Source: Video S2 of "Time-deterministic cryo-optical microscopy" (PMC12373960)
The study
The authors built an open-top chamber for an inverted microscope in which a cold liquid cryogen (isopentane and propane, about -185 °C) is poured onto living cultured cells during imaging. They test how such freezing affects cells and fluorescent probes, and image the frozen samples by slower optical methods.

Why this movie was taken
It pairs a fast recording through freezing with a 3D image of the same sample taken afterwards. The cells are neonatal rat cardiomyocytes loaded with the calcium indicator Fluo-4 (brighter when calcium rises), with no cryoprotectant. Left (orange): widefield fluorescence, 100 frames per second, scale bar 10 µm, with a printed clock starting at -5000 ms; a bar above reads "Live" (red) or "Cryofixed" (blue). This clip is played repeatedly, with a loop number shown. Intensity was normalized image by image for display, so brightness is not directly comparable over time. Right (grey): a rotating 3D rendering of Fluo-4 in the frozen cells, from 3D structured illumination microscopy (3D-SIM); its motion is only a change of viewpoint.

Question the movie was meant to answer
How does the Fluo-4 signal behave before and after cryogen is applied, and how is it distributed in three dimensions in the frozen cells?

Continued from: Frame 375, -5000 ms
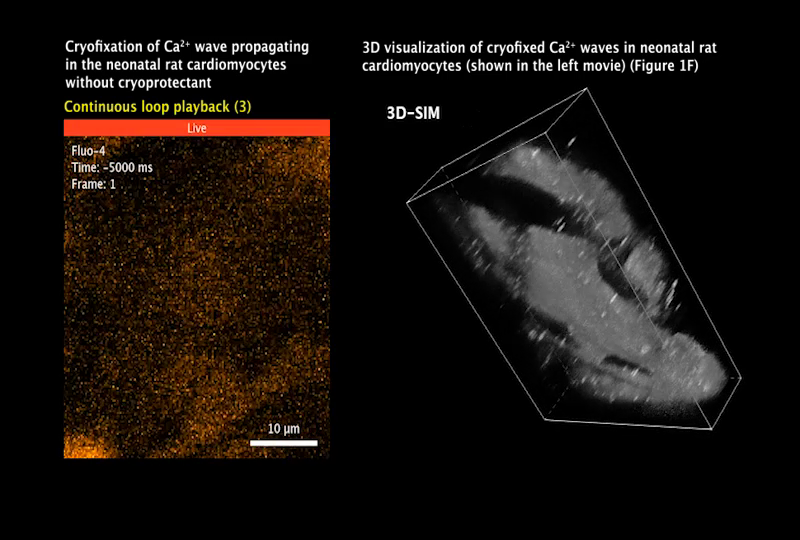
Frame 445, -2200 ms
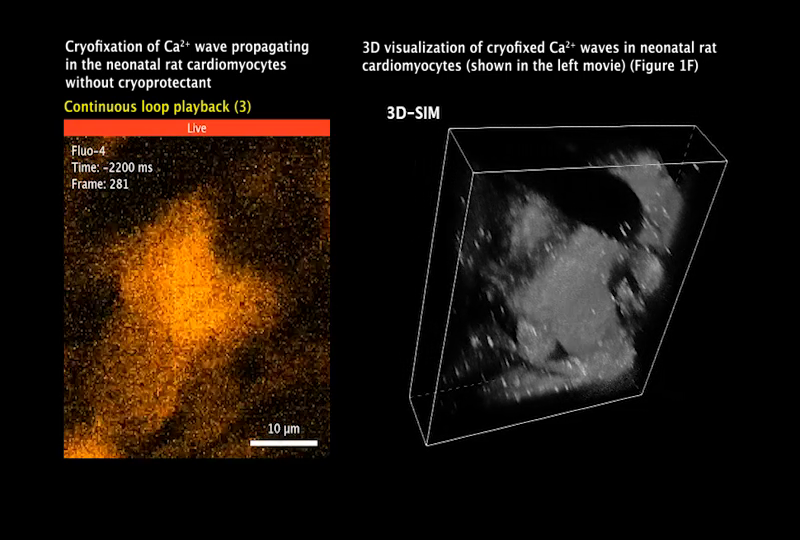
The replayed myocyte clears its first calcium wave and launches the second, caught here while it is still spreading around the nucleus-like oval. By -3140 ms Fluo-4 in the oval is nearly back to rest, and by -2700 ms release has restarted in a narrow strip beside the corner. The leading edges then gain nearly 30 µm in 500 ms, about 55-60 µm/s both toward the upper end and inward, so the 45 µm/s I gave for this wave was indeed only a minimum.

The front is almost straight while it crosses the oval, until about -2300 ms. By -2200 ms it has split into two arms, with a notch about 2-3 µm deep between them at the oval's far edge. The notch is not a cell edge, because calcium filled that area at -4100 ms. A nucleus lacks the sarcoplasmic-reticulum release sites that relay a wave, so the cytosol just beyond it may be triggered late. Uneven store refilling after the first wave, which ended by collision here, could also delay release.

The upper focus remains dark, unlike in the first wave, although a strip at the field's edge beyond it has begun to brighten.

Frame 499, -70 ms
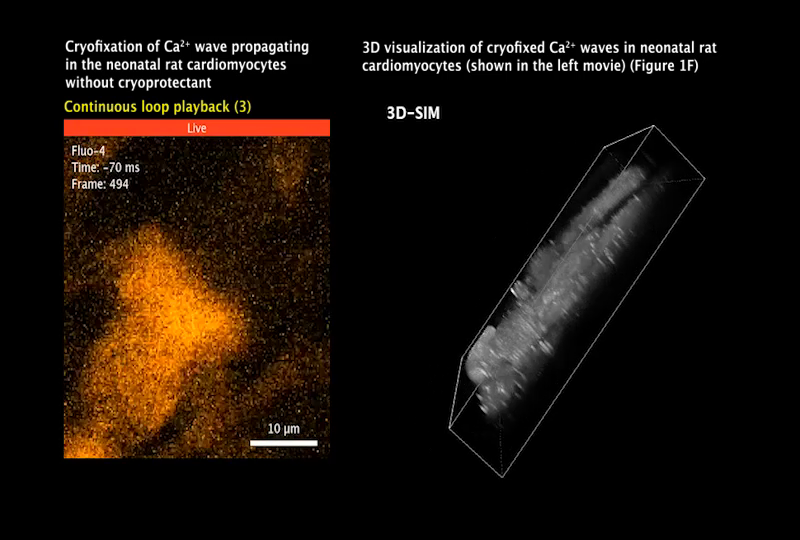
The replayed myocyte completes its second wave, rests, and relays a third along much the same route, so the release pathway is reproducible from cycle to cycle. Calcium fills the upper arm by -2000 ms. The nucleus-like oval outlasts the cytosol at -1500 ms, is almost gone by -1140 ms and is lost by -770 ms. The rest is not silent: a weak rise near the corner dies by -1000 ms and a local release on the near side by about -470 ms, before the strip beside the corner lights by -400 ms. The third front reaches comparable positions about 2.3 s after the second, against 2.0 s between the first two, consistent with stores refilling and ryanodine receptors recovering each time.

At -70 ms the front cuts almost straight across the middle of the oval, whose far half is still dim; its flanks lead by less than 1 µm. The second wave was equally straight at this stage and became notched only at the oval's far edge, so this frame neither supports nor excludes a delay caused by the nucleus.

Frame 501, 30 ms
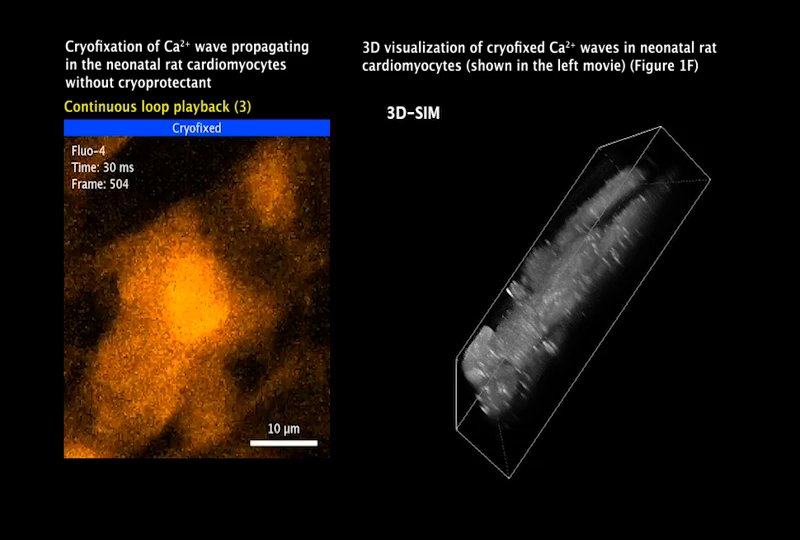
The third wave is stopped as it reaches the far edge of the nucleus-like oval. From -70 to 0 ms the flank nearest the upper end gains about 5 µm (75 µm/s), but the middle and the inward flank only about 3-4. The front is therefore slightly bent, though the middle lags the inward flank by less than 1 µm, far less than the notch in the second wave. A delay by a nucleus without release sites is possible, but this wave is weak evidence for it. From 0 to 30 ms the front moves by only about 0.7 µm.

Position is preserved better than brightness. Between 0 and 30 ms the oval becomes evenly bright and sharply edged, and the lobe begins to brighten, while the cytosol behind the front changes by only about 10%. Fluo-4 probably responds to cooling differently from place to place, unless focus shifted.

The upper oval, distinct by 0 ms, grows no further relative to the main one, while dim neighbours emerge by 30 ms. It therefore brightened before most of that general gain, and at the site of the first wave's upper focus, which favours a separate calcium rise over early cooling.

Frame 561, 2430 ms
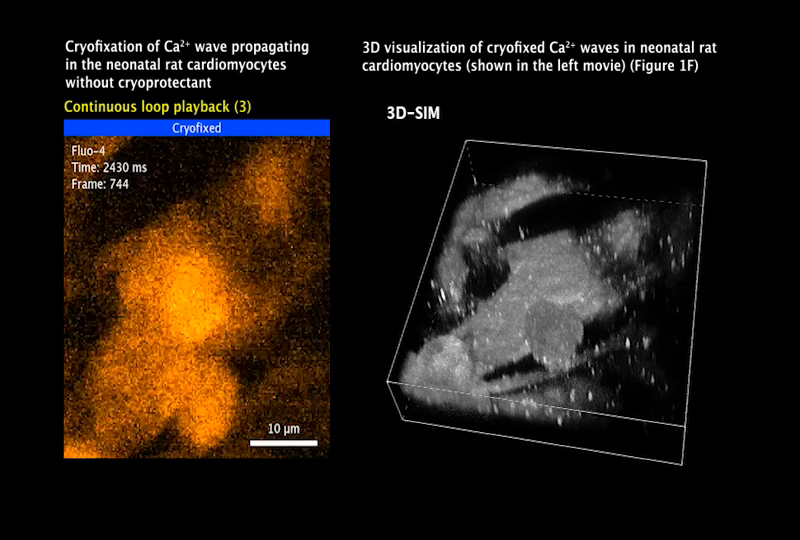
The frozen myocytes keep the third calcium wave in place for another 2 s: no front advances and the nucleus-like oval does not drain, as expected with diffusion, channels and pumps arrested. The one clear change again comes early. Between 30 and 430 ms the lobe below the oval overtakes the cytosol beside it, then stays put while the image becomes grainier, perhaps through photobleaching.

The 3D-SIM volume offers a possible reason. As it turns face-on, the smooth rounded domain lies across the broad cell's surface and projects past its edge, beside the same notch that flanks the lobe in widefield. The domain is thus probably the lobe, an overlapping cell or bleb, and its different depth would let a small focal shift or uneven cooling brighten it without calcium moving; late leak remains possible.

The same view shows the frozen wave in depth. Fluo-4 is strong through the body up to about the arrested front, then falls to less than half across cytosol that earlier waves filled, and rises again in a separate patch at the upper oval. That order follows the calcium pattern better than the cell outline, though thickness may add to it.

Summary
Neonatal rat cardiomyocytes carry calcium waves: in cardiac cells generally, ryanodine receptors on the sarcoplasmic reticulum release calcium that triggers their neighbours, then SERCA and the sodium-calcium exchanger clear it. Here Fluo-4 shows three main waves. The first starts near the corner cell at about -4730 ms and separately at the upper end by -4600 ms; the two meet around -4200 ms and fade without passing onward. The second (from about -2770 ms) and third (from about -450 ms) come from the corner side along similar routes; fronts move at roughly 45-70 µm/s. After the first two, most cytosol clears within about a second, while an oval, probably a nucleus, drains later. Smaller events die locally: weak rises near the corner (-3770 and -1530 ms) and a 6 µm release on the near side (-600 ms).

Cryogen stops the third front partway across near 0 ms, just after the upper site has begun to release again. The front shifts by only about 1 µm afterwards and holds until 2430 ms. Brightness still changes: noise falls at once, and a lobe below the oval brightens until about 430 ms.

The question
The movie answers the first half clearly. Before cryogen, Fluo-4 rises and falls in moving waves; afterwards no front advances and the oval does not drain. Position is preserved better than intensity, because cold probably brightens the dye, the lobe changes late, and display normalization prevents absolute comparison.

The second half is answered in part. The 3D-SIM views show Fluo-4 through a broad, flat cell, with a thick mass at one corner and a rounded domain overlapping it. They match the frozen widefield image. Signal is strong behind the arrested front, less than half as strong ahead of it within the same live-wave area, and high again at the upper release site. The volume thus probably shows the frozen wavefront in depth, although no live 3D image exists to separate calcium from thickness.

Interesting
1. The oval outlasts the cytosol after each complete wave, and the second front notches by 2-3 µm at its far edge (-2200 ms). A nucleus lacking relay sites could drain slowly and delay the front. Fairly sure of the nucleus; unsure of the delay, because the third front is almost straight. Test: add a live nuclear dye and a nucleus-targeted calcium indicator.

2. The corner side leads every wave, 2.0 and then 2.3 s apart, while the upper site fires on its own in the first and third only. Store refilling could set the interval, and the upper site may fire alone only when a wave has not reached it first. Fairly sure of the timing, unsure of the source at the corner. Test: image a wider field, and slow SERCA or alter ryanodine receptor opening.

3. The lobe brightens after the front has stopped (0 to 430 ms). Late calcium leak, uneven cooling or a focal shift in an overlapping cell could explain it. Sure of the change, unsure of the cause. Test: freeze cells carrying a calcium-insensitive dye or clamped calcium, and track focus.

